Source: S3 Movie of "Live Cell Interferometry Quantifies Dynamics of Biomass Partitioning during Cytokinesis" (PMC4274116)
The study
The authors use live cell interferometry, which measures the phase shift of light passing through a cell to give its dry mass independently of shape, to follow single cultured cells through division and measure the mass of each daughter.

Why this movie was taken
It is one of four example divisions of mouse L-cells (adherent fibroblasts) growing on a silicon slide; no drug is mentioned for it. There is no fluorescent marker. Colour represents the interferometry signal (phase shift, proportional to mass per area); the background is dark blue, and white to orange-red appears to mean higher values, though no colour bar is in the frames. Red lines are cell outlines found by the watershed transform in software, not a stain. The cell of interest is centred; other cells are neighbours. Single panel. The printed clock runs from -18 to 301 min; in the paper, time zero is the last measurement of the parent as one cell. The stated imaging interval is 3 min, but the frame count suggests less per movie frame. Scale bar 20 µm.

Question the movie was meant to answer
How is mass shared between the two daughter cells during and after division, and does the sharing change with time?

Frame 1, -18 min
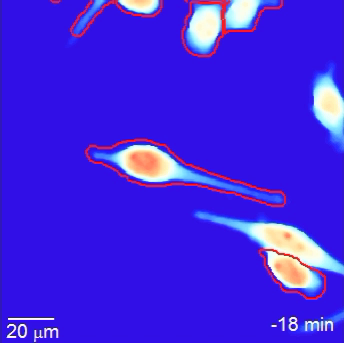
A mouse L-cell fibroblast is approaching division, when it must pass its whole dry mass, mostly protein plus nucleic acid and lipid, to two daughters. Adherent fibroblasts normally disassemble many of their focal adhesions on entering mitosis, and cortical actomyosin tension and osmotic pressure round them up. The spindle then separates the chromosomes, and an actomyosin ring placed by the anaphase spindle splits the cytoplasm. Ring position largely sets each daughter's share, but cytoplasm can still flow through the narrowing bridge, and afterwards each daughter grows on its own. Because phase shift sums material through the cell's height, the experiment can weigh both daughters despite these shape changes and ask whether the split is equal and stays so.

At this point the parent is still one spread, bipolar cell. Its mass is concentrated in a thick oval body about 25 µm long, with a thin process of nearly 50 µm on one side and a short one on the other, so it has not fully rounded and shows no furrow. With 18 minutes left as a single cell, it is probably in late G2 or early mitosis, its body perhaps already thickening. Chromosomes are unlabelled, so the phase cannot be fixed; the neighbours' compact dense spots are probably nucleoli.

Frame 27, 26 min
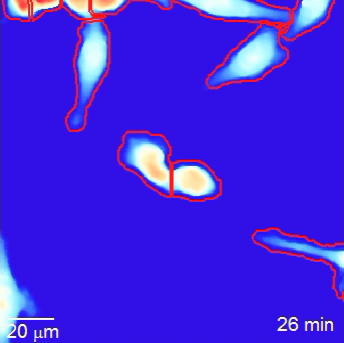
The parent has rounded, divided and begun rebuilding two adherent daughters. By -12 min its body was a compact ball crossed by a dense bar at right angles to the long process, probably the metaphase plate edge-on; reaching that within 6 minutes suggests the cell was already in early mitosis at -18 min. Its summed phase stays within about 1% throughout, so rounding concentrates the dry mass without changing it. The bar persisted at -3 min while the process shortened. The body is still single at 0 min and two cells by 2 min, split along the process axis, as expected if the spindle lay perpendicular to the bar. The daughter on that side inherited the remaining process and had drawn it in by 11 min, so cytoplasm in the tail became part of her share.

The sister pushed out a thin protrusion by 20 min, and by 26 min both bodies are less dense per area, as expected when cells flatten while adhesions re-form. The first split is nearly even, with about 51-52% in the sister. By 20-26 min she holds about 53-56%. The inheriting daughter's sum falls by more than 10% while the pair's total falls by about 4%, so part of this drift is probably measurement error in steep-sided, touching cells. The daughters still touch along a broad front, so abscission cannot be judged.

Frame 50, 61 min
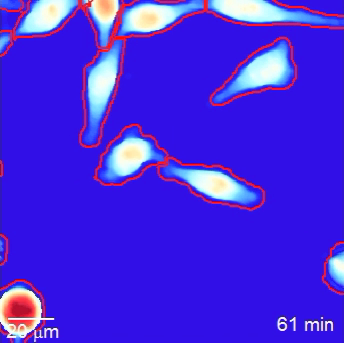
The daughters crawl apart, and the share of dry mass between them shifts while they are still joined. Until about 41 min the less settled daughter holds 54-55% of the pair's summed phase; by 48 min the split is even, and by 53-61 min she holds 48-49%. She loses about 10% while her sister gains about 13%, and their total stays within about 2%, so neither growth nor flattening explains it. Cytoplasm may flow through an open bridge, perhaps pressed out as her cortex contracts. One daughter overlapping the other at the contact, then pulling free, could shift the apparent share too. The line between them lies on the neck, and moving it by about 1 µm would account for only about a fifth of the change.

Their dense centres, about 20 µm apart at 26 min, are about 40 µm apart by 61 min. One daughter extends a protrusion directly away from her sister by 44 min and becomes slender and bipolar. The other pushes out short protrusions in several directions, including one beside the contact that appears by 46 min and is gone by 55 min, probably Rac-driven actin protrusion in which only adhering extensions persist. The contact narrows from about 8 µm at 41 min to 1-4 µm by 57-61 min, so little mass lies there now. It may be a midbody bridge or mere touching.

Two neighbours at the field edge round into dense balls between about 49 and 55 min, probably entering mitosis.

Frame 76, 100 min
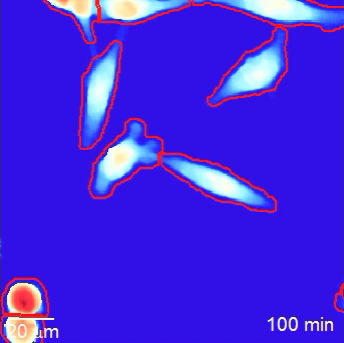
The daughters have stopped moving apart quickly, and each works out its own polarity while their tips repeatedly meet and part. Their dense centres reach only about 45-48 µm apart by 85-100 min, from about 40 µm at 61 min. The tips are visibly separate at 76-78 min and again at 82-85 min, with about 6-7 µm between their dense margins and no signal above background in the gap, and they rejoin by 86 min. A taut bridge should not part and re-form, so renewed adhesion between exploring tips explains this contact better, although a very thin strand could escape detection. The mass share stays near 48-49% for the thicker daughter through 95 min, so the earlier shift has ended.

The slender daughter fans out beside the contact at 64-67 min, withdraws that fan, broadens her far end from 75 to 87 min, fans again at the contact at 88-91 min and ends as a tapered spindle. Her body becomes less dense per area as she lengthens. Her sister remains thicker and ends with several short arms, so no front has won. Her greater density reflects compactness rather than more mass, because her total is about equal or slightly lower.

The rounded neighbour beyond the thicker daughter divides between 79 and 81 min, roughly 25 minutes after rounding, confirming that it was in mitosis. Its daughters are still compact at 100 min.

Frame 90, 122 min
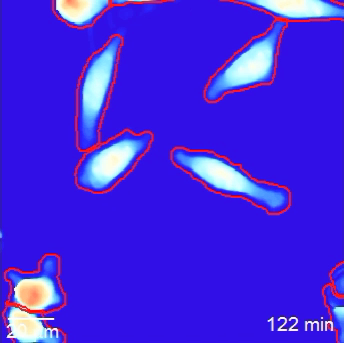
The sisters part again between 113 and 114 min, this time without rejoining by 122 min. The thicker daughter first merges her short arms into one broad arm reaching her sister, and by 108 min it has been drawn thin. After release the tips withdraw by about 10 µm, yet the dense centres stay roughly 45-48 µm apart, so the ends retract while the bodies remain anchored. Mammalian abscission often takes an hour or more after furrowing, but these tips had already separated and re-formed contact, so loss of simple adhesion is now the likelier reading; a very thin strand could still escape detection. The thicker daughter's share is about 48% after the parting, close to its value before 95 min, so separation brings no net exchange. Her brief apparent rise to about 51% near 100-105 min comes as a speckled arm presses against her sister's tip, and is probably boundary reassignment and phase error.

Freed, the thicker daughter swings her narrow end away from the old contact and becomes an oval cell, again touching the neighbour on her other side. Her sister widens her far end, probably a lamella.

The daughters of the neighbouring division flatten and put out protrusions by 122 min; one's brief dimming at 103 min is probably a phase error, not mass loss.

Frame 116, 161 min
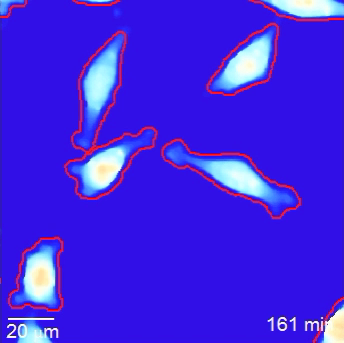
The sisters behave as independent cells, each remodelling both ends as the bodies slowly move apart. Their dense centres separate from about 48 to 59 µm, gradually and with no surge just after the tips parted, which gives no support to the idea that a link had been holding them. Facing tips nearly meet at 141-144 min, withdraw abruptly to about 15 µm apart by 148 min, then approach again by 161 min without visibly rejoining. Such reversals probably reflect alternating actin-driven protrusion and myosin-driven retraction, so a small gap need not mean a surviving bridge. The share holds at about 48-49% for the thicker daughter while the cells remain visibly apart.

The thicker daughter pushes several short arms from her rear by 141 min while her centre later becomes denser, probably because cytoplasm gathers around the nucleus; a higher peak alone does not show growth. Her neighbour contact breaks and re-forms, arguing against stable adhesion. Her slender sister lengthens from about 57 to 65 µm, and her far lamella narrows, refans and forks.

The daughters of the neighbouring division also separate, and one flattens and elongates.

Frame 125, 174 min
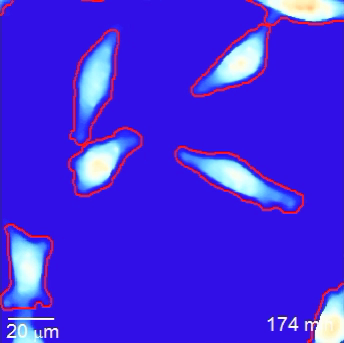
The sisters have paused rather than continuing to move apart: each withdraws her facing end and simplifies her shape while her body stays put. Their dense centres remain about 60 µm apart, but the gap between the facing tips widens from about 5 to 15 µm. The thicker daughter's knobbed arm becomes a shorter, blunter one and her small rear arms are absorbed. Her slender sister's near end narrows to a taper, and by 174 min her forked far end has lost a branch, shortening her from about 64 to 60 µm. Most likely weakly adhering protrusions are being pulled in by actomyosin while adhesions under the body hold, which returns cytoplasm to the body without changing the cell's total mass.

The thicker daughter loses her left-neighbour contact at 162 min and regains it by 165 min, again a transient touch. The upper lower-left daughter elongates between four corner protrusions, and her dense centre fades as she flattens. A faint signal now reaches toward her sister, so renewed contact is possible.

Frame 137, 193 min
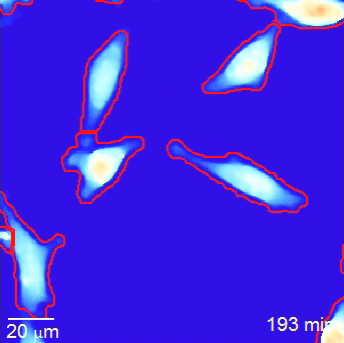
The sisters are still moving apart, but in different ways: the slender daughter shifts her body outward while the thicker one stays put and probes in several directions. Their dense centres separate from about 61 to 67 µm. The slender cell's far end briefly forks, then merges into a blunt front by 193 min as her mass follows it. Her facing end draws out into a thin, knobbed tail that reaches back toward her sister, so she lengthens to about 66 µm. This probably combines traction at the far front with a weakly protruding or still-adherent rear.

The thicker daughter loses her neighbour contact by 181 min as that cell retracts, then becomes four-armed, one arm meeting the neighbour again by 190 min. Her dense centre persists, so little of her mass enters these thin arms. Faint material lay in that gap beforehand; if it is the neighbour's, the watershed boundary would slightly inflate her measured mass. Even so, her share stays at 48-49%, so the arm changes her shape far more than her mass.

One daughter of the neighbouring division elongates and meets another cell at the field edge.

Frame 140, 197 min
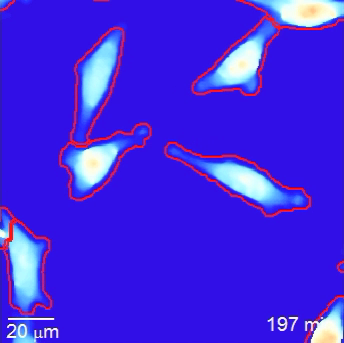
The thicker daughter is settling on a single dominant protrusion while both bodies stay put: the dense centres remain nearly 68 µm apart, and the whole field shifts together, so that drift is not migration. Her notched outer side fills in, and the arm facing her sister lengthens by about 6 µm, mostly in the last minute or two, ending in a small knob. This probably reflects fast actin-driven extension at one site, with too little mass to alter her dense centre. The slender sister's tail narrows but holds its reach, so the gap closes from about 10 to 7 µm without contact. Her blunt far front sharpens into a narrow tip with a side corner.

Between 196 and 197 min the boundary with the touching neighbour jumps about 5 µm toward the thicker daughter, assigning the faint junction to that neighbour. Her arm may have withdrawn as the neighbour advanced, or the watershed reassigned the material. Her summed phase changes by less than 1% across the jump, so the junction holds too little mass to affect her share either way.

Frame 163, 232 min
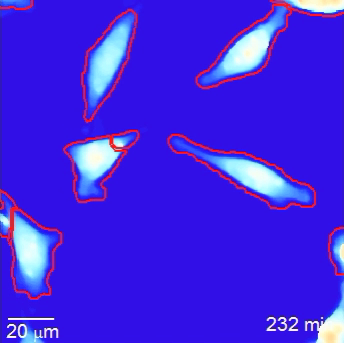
The thicker daughter is cycling protrusions while both sisters' bodies hold their positions: their dense centres stay about 70 µm apart. Her sister-facing arm retracts by 209 min, regrows to within about 3 µm of the slender cell's tail by 220 min, then shortens, leaving a 13 µm gap. No visible link forms, which supports independent probing rather than a surviving bridge. Meanwhile her end opposite the touching neighbour narrows and fans into a foot by 232 min, probably a new adhering lamella. The slender sister thins and re-extends her tail at nearly constant overall length.

The neighbour's contact with her breaks and re-forms several times between 200 and 232 min and is open at the end, leaving faint material in the gap.

At 217-218 min and then from 224 min the watershed cuts off the thicker daughter's arm at a dense spot near its base. Signal runs across that line, so this is probably mis-segmentation, not fission. The cut piece holds about 9-12% of her mass; with it included her share stays near 48-49%, whereas counting only the body would make her share seem to fall to about 45-46%. The earlier boundary jump now looks more like reassignment, because the junction material switches owner repeatedly.

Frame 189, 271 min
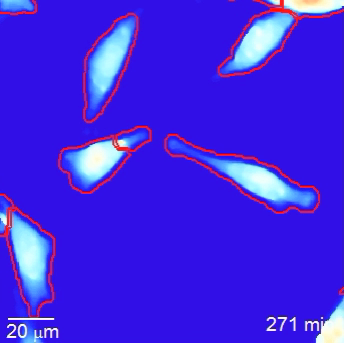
The sisters keep their bodies anchored about 70 µm apart while the thicker daughter consolidates several competing protrusions into a front-and-tail shape. Her foot narrows as a second arm grows on her outer side by 252-258 min, and by 271 min both have merged into one broad edge facing away from her sister. This probably means neighbouring lamellae joined into one front, although her nearly stationary dense centre shows that she is not yet migrating. The foot I called a lamella did not persist separately.

Her sister-facing arm fans and forks within about 4 µm of the slender cell by 246 min, shrinks to small spikes by 258 min, then becomes a single blunt process. A gap always remains, supporting independent probing. The slender daughter changes little.

The dense spot and watershed cut persist at the arm's base, except for one frame at 236 min when the arm is counted with the body, while signal continues across. The spot probably acts as a second segmentation peak; because it can turn into a dark notch between frames, as at 223 min, a local phase error is likelier than a compact structure. The cut arm holds about 8-14% of her mass. With both pieces included she keeps 48-49% of the pair's mass, and both sisters are slightly heavier than at 232 min or unchanged, as expected from slow growth.

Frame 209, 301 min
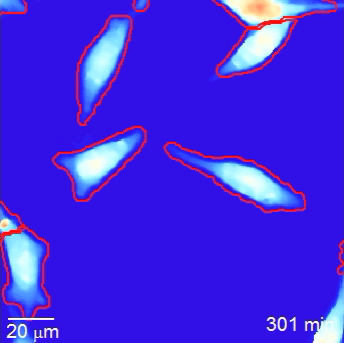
The sisters finish the movie as separate, anchored cells of nearly equal mass, each holding one long axis while remodelling its ends. The thicker daughter's broad outer edge does not become a lasting front: by 286 min two corners have drawn out with a concave margin between them. Concave edges like this usually mean that adhesions hold the corners while actomyosin pulls the unattached membrane inward. Her slender sister absorbs her far knob by 276 min and ends as a taper, shortening by about 4-5 µm. The facing tips never join.

The thicker daughter's arm is counted with her body at 274-282 min, cut off at 283-300 min, then reunited at 301 min, confirming mis-segmentation. The spot at its base turns dim when the cut vanishes, then dense again within minutes, as expected of a local phase error. The cut-off arm holds about 10-14% of her mass. With it included she has about 49% of the pair's mass from 255 min to the end, so her greater density reflects thickness, not a larger share. Since the final parting both sisters have gained roughly 10%, at similar rates of about 3-5% per hour, so separate growth has changed the ratio by a percentage point at most.

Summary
A dividing fibroblast hands its dry mass to two daughters when its contractile ring cuts the cytoplasm; each daughter must then re-adhere, restore polarity and grow. At -18 min the parent is spread and bipolar. By -12 min its body has rounded around a dense bar, probably the metaphase plate, and two cells are present by 2 min. One daughter draws in the parent's remaining process by 11 min. Both flatten by 26 min and crawl apart by 61 min. While they are still joined, between about 41 and 53 min, the apparent mass balance shifts from the thicker daughter toward the slender one. Their tips then part at 76-78 and 82-85 min, touch again, and separate for good by 114 min. Their dense centres move steadily from about 48 µm apart at 122 min to 67 µm at 193 min, then hold near 70 µm as the bodies stay anchored. The slender daughter keeps one axis, while her thicker sister repeatedly grows and withdraws arms, probably through actin protrusion and actomyosin retraction, before settling into an elongated shape with a concave edge by 301 min.

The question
The sharing changes early and then stays nearly constant. Summing the displayed phase within each cell, the parent's total stays within about 1% as it rounds. The thicker daughter holds about 51-52% just after division, about 54-55% at 15-40 min, 50% at 48 min and 48-49% from 53 min to the end. The shift at 41-53 min is about 6% of the pair's mass: she loses about 10%, her sister gains about 13%, and their total hardly changes. That points to redistribution between joined cells rather than unequal growth, although overlap at the contact could mimic part of it. The earlier rise toward 55% is less certain, because the pair's total drifts by about 4% then. After the final parting both grow about 3-5% per hour and the ratio moves by no more than about one percentage point. The same reading gives roughly 51:49 for the companion movie described as symmetric and 44:56 for the asymmetric one, so this pair goes from mildly unequal to nearly equal. These values are relative, read from the display on the assumption that its scale is linear. At 217-218 and 224-300 min the watershed often cuts off the thicker daughter's arm, about 8-14% of her mass, which must be added back.

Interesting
First, the balance reverses within about 12 minutes, half an hour or more after furrowing. Cortical contraction could press cytoplasm through a still-open bridge, or one daughter could have overlapped the other. I am fairly confident of the measured shift and only moderately of real transfer. Photoactivated cytoplasmic GFP with a membrane marker, plus confocal sections of the contact, would separate these.

Second, the slender daughter re-spreads along the axis of the parent's long process, as the frames at -18 and 100 min show. In other cells, retraction fibres keep a memory of the mother's shape and guide daughter respreading (PMC7614879), so fibres left by the parent could guide her. I am fairly sure of the alignment but not of the cause, since separation along the spindle axis could produce it too. Imaging paxillin and a membrane marker through mitosis, or dividing cells on micropatterns, would test this.

Third, the tips part twice and re-form contact before the final separation at 113-114 min. This fits transient adhesion better than one lasting bridge, so abscission may have come earlier. Traction can rupture the intercellular bridge of human fibroblasts without ESCRT complexes under some conditions (PMC5823655), but nothing here reports a midbody. Tubulin and ESCRT-III markers would time abscission; my confidence is moderate.

Fourth, the sisters behave differently for hours although their masses are nearly equal: one stays bipolar, the other keeps probing. Unequal inheritance of adhesion or polarity components could cause this, but so could neighbour contact. Many isolated pairs with Rac and RhoA biosensors would help.

